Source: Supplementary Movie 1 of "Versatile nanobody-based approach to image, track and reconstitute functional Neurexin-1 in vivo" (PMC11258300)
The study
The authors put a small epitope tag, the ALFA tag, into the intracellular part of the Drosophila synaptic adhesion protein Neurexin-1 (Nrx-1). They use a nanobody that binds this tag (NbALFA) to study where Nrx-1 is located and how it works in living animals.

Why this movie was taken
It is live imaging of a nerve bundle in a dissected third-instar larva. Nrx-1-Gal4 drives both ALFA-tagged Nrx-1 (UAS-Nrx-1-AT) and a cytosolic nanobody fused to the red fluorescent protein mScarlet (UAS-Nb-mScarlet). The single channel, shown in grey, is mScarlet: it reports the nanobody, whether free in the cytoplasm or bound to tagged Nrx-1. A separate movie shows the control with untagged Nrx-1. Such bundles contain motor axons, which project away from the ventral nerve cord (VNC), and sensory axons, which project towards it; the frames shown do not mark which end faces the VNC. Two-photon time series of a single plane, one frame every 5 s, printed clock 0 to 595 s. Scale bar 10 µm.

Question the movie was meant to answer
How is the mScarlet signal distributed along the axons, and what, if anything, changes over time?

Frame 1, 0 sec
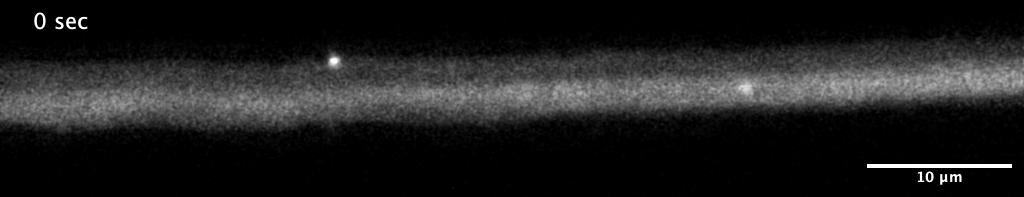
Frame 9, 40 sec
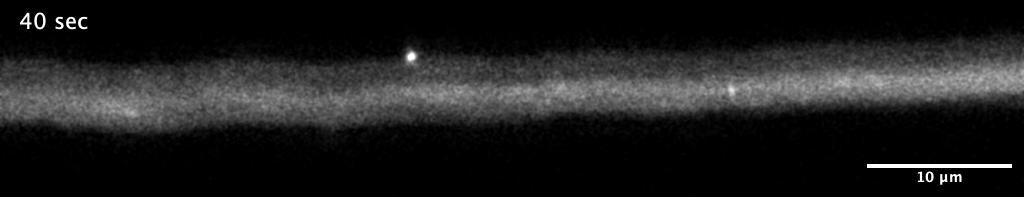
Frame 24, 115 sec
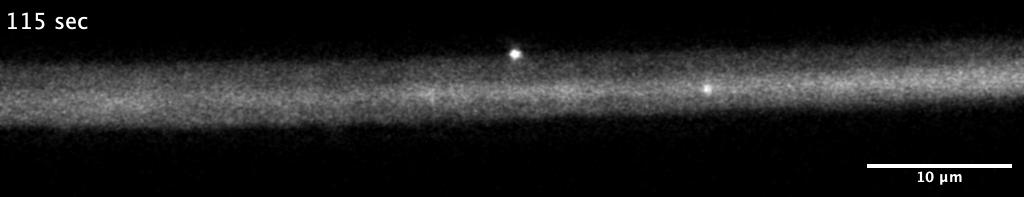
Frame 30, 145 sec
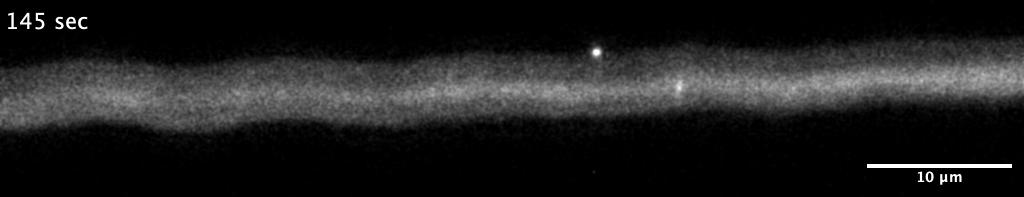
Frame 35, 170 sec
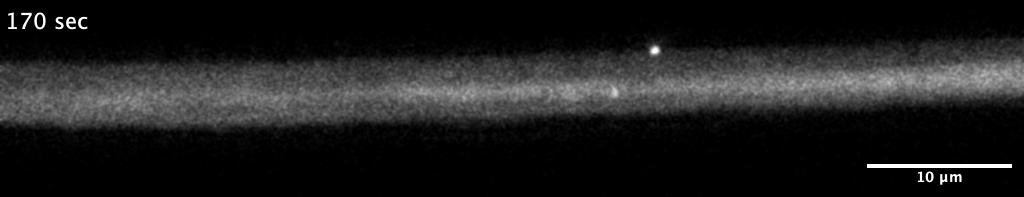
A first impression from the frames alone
Discrete Nb-mScarlet carriers travel long distances in both directions through a mostly static diffuse pool. The frames show the intense structure advancing about 45 µm until it leaves view. The fainter one travels about 35 µm the opposite way by 550 s, and dimmer specks go both ways. The axon texture and a diffuse patch stay nearly in place, so nerve drift cannot explain this. It is known that vesicles are hauled along axons by kinesin and dynein. I infer that much visible Nrx-1 traffic is packed into rare, bright carriers. Opposite directions could mean delivery plus retrieval of Nrx-1, or one motor type in motor and sensory axons of opposite orientation.

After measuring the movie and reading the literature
Bright neurexin-labelled specks travel both ways along nerve
In a live fly larva nerve, at least four specks of labelled neurexin, two going each way, move tens of micrometres through a diffuse glow that hardly moves, which is what the paper itself reports and plots.

Neurexin-1 is made in the neuron's cell body and must reach distant synapses. Here a red nanobody binds tagged neurexin, and the reader saw specks travelling in opposite directions through a nearly still glow. The pixels confirm it for four specks in this one nerve, two each way. The bright speck at the edge moves 47.7 µm rightward in 335 s. The fainter one moves 35.1 µm leftward by 550 s, with long pauses. With both masked, one dim rightward and one dim leftward speck exceed every shifted comparison path; a second leftward candidate does not and is dropped. Those paths were chosen by eye first, so the ranks are optimistic. The static texture shifts by at most 1.5 µm, so drift is not the cause.

What is not tested comes first for the cause: no motor was perturbed, axon types were not separated in the nerve, and no membrane marker was followed in moving specks. Motor transport is therefore inferred from long opposite runs with pauses.

The one untagged nerve gave no tracks, while artificial specks were recovered in 12 of 12 cases at the fainter speck's contrast, 10 of 12 at three quarters of it and 1 of 12 at half. The control thus excludes carriers like the two main ones, not very dim ones, and that nerve is dimmer. Movies 3 to 6 add no motion evidence; my tracker there linked noise, more in the control than in the tagged movie.

The reader's inference that visible traffic is packed into rare bright carriers is only partly supported. The two main specks hold about 0.5% of displayed signal, with the brighter saturated. The glow may include much bound neurexin, since the nanobody mirrors tagged Nrx-1 in fixed tissue, and motion inside it would not be resolved. The cargo could also be overexpression aggregates, as a referee argued, although Rab2 overlap in somata and puncta with edited Nrx-1 speak for vesicles. Delivery plus retrieval cannot be told from one motor in motor and sensory axons; a referee said so and the authors agreed.

The paper already reports all this. The legend says bidirectional traffic; Fig. 6a shows this nerve with arrows on these two specks and their crossing tracks, 6b the blank control, and 6c velocities of 62 vesicles. By its arrows, the bright speck leaves the VNC and the faint one approaches it. Two-way Rab2 and dense-core vesicle traffic in larval axons is also known. The observation is real and already published; nothing in it is new.

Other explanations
1) Drift, nerve waves or splicing, <2%: drift is 1.5 µm or less, specks go opposite ways, no duplicated frames. 2) Overexpression or nanobody aggregates hauled by motors rather than normal precursor vesicles, about 35% (overlaps with the main reading). For: both parts overexpressed, very bright spot, slow compared with 1.2-1.7 µm/s for neurexin in culture; raised by a referee. Against: 75% of Nrx-1-AT/Nb-mScarlet vesicles in fixed somata are Rab2-positive (Supplementary Fig. 17), and heterozygous edited Nrx-1-AT gives fixed puncta in sensory neurons. 3) Endosomal or degradative carriers for the inward movers, about 30% (inference; retrograde Rab2 carriers exist). 4) A lies in a glial or blood cell at the edge, about 7%: it sits up to 0.8 µm beyond the fluorescent border; steady travel parallel to the nerve favours a dim edge axon. 5) Opposite directions from motor plus sensory anterograde transport alone: not separable here; the authors use this argument, and say their BG380 line labels both types too.

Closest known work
PMC11258300 (opened; the source): same movie, same nerve, same conclusion, with control, kymograph and velocities; lacks motor knockdown and clean axon-type separation. Nothing in the finding is left as new. PMC8025234 (opened): Rab2-positive presynaptic precursors move anterogradely (about 0.7-0.8 µm/s) and retrogradely in larval axons; different cargo marker, faster. PMC12772503 (opened): dense core vesicles circulate both ways in larval motor axons, depending on Rab2, kinesin-1, kinesin-3 and dynein; supplies for another cargo the motor test missing here. PMC6837583 (abstract only): neurexin sorting by SorCS1/Rab11; polarity rather than fly axonal motion.

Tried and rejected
A first spot count with one global noise level gave more spots in the control (7.2 against 1.6 per frame) because its noise is uneven; replaced by per-pixel noise, linking and spike-in. The linker did not pick up the dim specks; they needed a guided path test, which one of three candidates failed. A slope-energy search was dominated by near-zero slopes and its control had an appended wrap, so it is unused. Trackers on Movies 3-6 returned nothing or linked noise, more in the control. The first report's phrases that the glow is largely unbound nanobody and that at least two dim specks go left are withdrawn.

